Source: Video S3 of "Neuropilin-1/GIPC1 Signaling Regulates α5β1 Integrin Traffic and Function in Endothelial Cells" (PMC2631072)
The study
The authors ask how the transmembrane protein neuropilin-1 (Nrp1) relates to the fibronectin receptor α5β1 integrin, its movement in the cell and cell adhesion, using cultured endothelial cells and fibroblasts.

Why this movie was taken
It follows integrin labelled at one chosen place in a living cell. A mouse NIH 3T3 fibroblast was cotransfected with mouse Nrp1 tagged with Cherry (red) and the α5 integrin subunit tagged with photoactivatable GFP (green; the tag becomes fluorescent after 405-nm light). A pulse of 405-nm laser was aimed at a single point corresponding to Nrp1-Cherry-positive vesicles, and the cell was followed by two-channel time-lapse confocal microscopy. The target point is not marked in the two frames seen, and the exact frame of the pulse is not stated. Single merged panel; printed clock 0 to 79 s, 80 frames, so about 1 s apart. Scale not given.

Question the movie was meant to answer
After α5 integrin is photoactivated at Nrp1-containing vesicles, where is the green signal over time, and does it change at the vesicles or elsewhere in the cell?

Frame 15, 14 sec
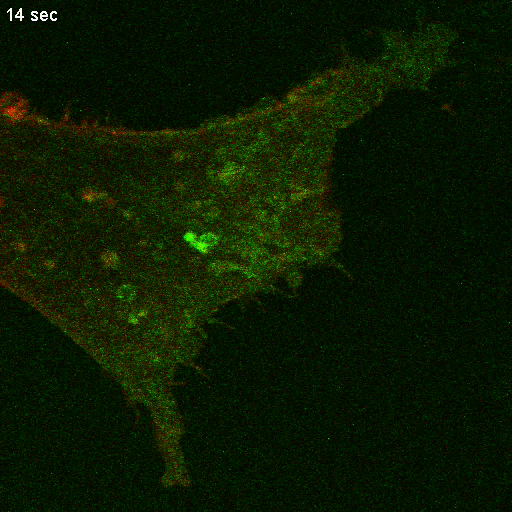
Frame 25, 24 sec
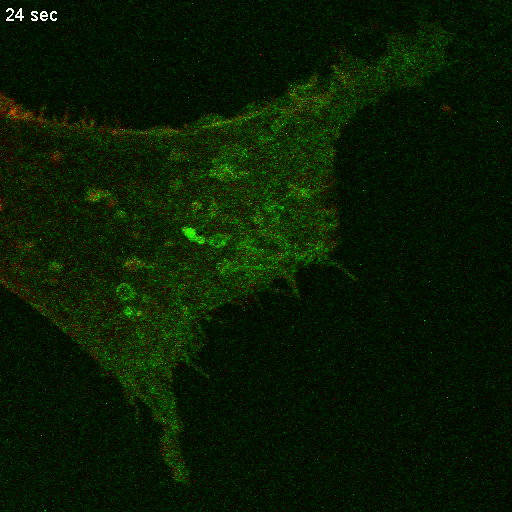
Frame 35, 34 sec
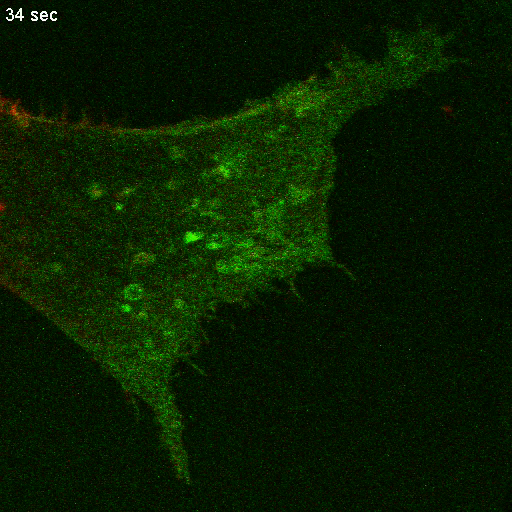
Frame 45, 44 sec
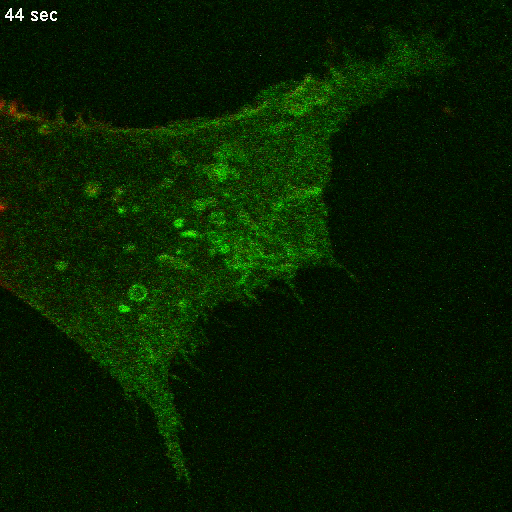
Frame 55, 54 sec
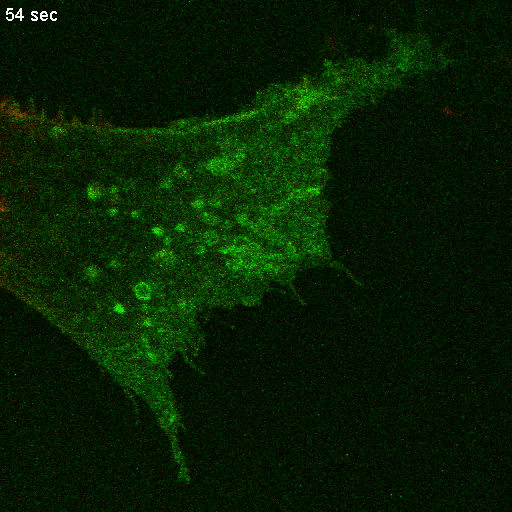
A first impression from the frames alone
The pulsed ring may end inside or against the streak patch, a possible delivery route the notes did not follow. Frames: the α5 ring in the pulsed chain is distinct until about 29-31 s and lies closer to the spiny margin than the other pulsed bodies. At 33-36 s it loses its clean ring outline. At 36-40 s a bright comma or strand lies between the remaining pulsed bodies and the inner end of the streak patch, which looks denser in the same interval. The notes follow the two compact bodies and say that no pulsed carrier reaches the streaks, but the ring's fate is not accounted for. Inference: the ring could have tubulated, fused with the surface, or moved in among the streaks, which would bear directly on the movie's question. It could equally have left focus or become hidden under rising lamellar signal, and the streaks also brighten as the whole cell does. Limit: this rests on sampled frames, and identity is lost at the critical step.

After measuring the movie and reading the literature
A separate dot, not the ring, reaches streaks
In one cell, the glowing ring-shaped vesicle is not seen to empty into the integrin streaks: a separate small bright dot slides along the ring's lower edge and stays at the inner corner of the streak patch for about 19 seconds, while the ring is still visible behind it for at least the first few seconds, and what happens to either of them later cannot be told.

Missing first: this is one event in one cell, with no adhesion marker, z-stack or pH-sensitive tag. Pulsed origin, docking and fusion of the object described below cannot be tested here.

The reader asked whether a ring-shaped α5-positive endosome, lit by the pulse, ends in the streak patch. The scene is there but joined up wrongly. The ring is intact at f20-32. From f28 a second small bright punctum lies below the chain. It moves to the ring's lower rim at f35-36 and to the inner corner of the patch at f37. Its old place empties at f34 and its new place, not bright before, fills at f37. This punctum is the 'comma'. As it crosses the rim, the ring looks broken, yet with punctum and chain masked the ring still exceeds all 117 local control sites at f36 and f40. After that the evidence thins: f42-46 is at the 91st-93rd percentile, f48-52 recovers, f54 is at background. The ring's end is therefore unknown, but it does not come when the reader placed it.

The streaks show no ring-timed delivery. The inner core does rise 25% at f36-39, high for the cell (92nd percentile), but it starts before the punctum docks, the distant leg rises 29% too, and by f44-55 the core is ordinary. The corner's 36% rise falls to 11% once the punctum is masked.

The punctum stays to f55, about 19 frames, then fades and is gone at f58; a spot is near the place again at f62-66. Its surround brightens as it goes (96th percentile in space, 85th in time), but to the left, not on the streak side. Fusion, movement and loss of focus remain open.

Its origin is also open. It appears within one frame without a neck to the chain, the chain shows no clean loss, and some unpulsed puncta are as bright. Two of the three sudden bright appearances in the cell were in unpulsed places.

The source paper's Fig 8 plots this patch against the pulsed vesicles and infers recycling, without following a vesicle. Unpulsed regions brighten too, so the plot alone does not identify the patch's source. PMC5603536 later showed integrin exocytosis clustered near focal adhesions, with proper fusion evidence. What is left here is one dwell at a streak edge.

Commitment: two objects crossing, about 85%; ring emptying as described, about 4%.

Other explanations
(a) Ring empties into the streaks at f33-40 as described, about 4%: against, ring score at f36 and f40. Partial transfer when the two touch is not excluded: rim contrast falls from about 51 to 28 by f36. Later loss of the ring, after f41, by fusion, focus or masking: cannot tell.
(b) Ring masked by rising lamella or a focus change: contributes; the lower cell including the distant leg brightens around f34-40.
(c) Punctum not pulsed, entering from another plane, about 45%: it appears within one frame (1,188 to 4,688) with no neck to the chain 16 px away; the chain shows no matching loss; unpulsed puncta are as bright. Of 3 sudden bright appearances found in the whole cell at f20-55, 2 are in unpulsed places, though only this one is re-detected in 4 of the next 4 frames. Red/green 0.136 against chain 0.184 and unpulsed 0.233 (range 0.08-0.61) does not decide.
(d) Punctum fuses at f56-58: possible, about 15%; surround rises, but away from the streaks and within what this site shows in other windows. Leaving focus or moving on is equally open.
(e) Streak brightening is pulsed cargo: not needed; unpulsed regions rise too.
(f) Drift, repeated frames, saturation: excluded as causes.

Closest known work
Nearest: PMC5603536 (opened): pHluorin-β1 integrin in TIRF; exocytosis clusters near focal adhesions, with spreading signal. Same: integrin carriers arriving near adhesion-like places. Differs: tag here is not pH-sensitive, no adhesion marker, no demonstrated fusion. Left as new: one dwell of about 19 s at a streak edge, of unproven origin. PMC2631072 (source, opened): same movie, pooled regions. PMC3507630 (opened): single-point photoactivation of paGFP-α5 in CLIC3 vesicles, loss there and gain at adjacent membrane; other compartment, pooled signal in the passages read. PMC11126613 (opened in part): NRP1/2 and Rab11 recycling of α5; no single-carrier fate in the passages read. PMC5122980 and PMC6070338 (search openings only): α5β1 recycling in endothelium; Rab6 carriers to focal adhesions.

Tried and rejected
Ring persistence to f54, as I first wrote: withdrawn; with the centre held fixed and local controls it is significant to f40, not at f42-46 or f54. The unmasked ring detector slid onto the punctum. First masked run gave no output. Brightness and red/green ratio as proof of pulsed origin: not decisive. Chain loss at f28: 30.5k, 26.4k, 26.7k, 28.1k at f26-29, no clean step. 'Stays compact, no unloading' without an end date: narrowed to f55, as the dot is gone at f58. Fusion burst at f58: surround at 96th percentile in space but 85th in time, and in the wrong direction. Patch normalised to upper lamella alone peaks at 2.18 at f35-39; misleading because the lower cell brightens then.

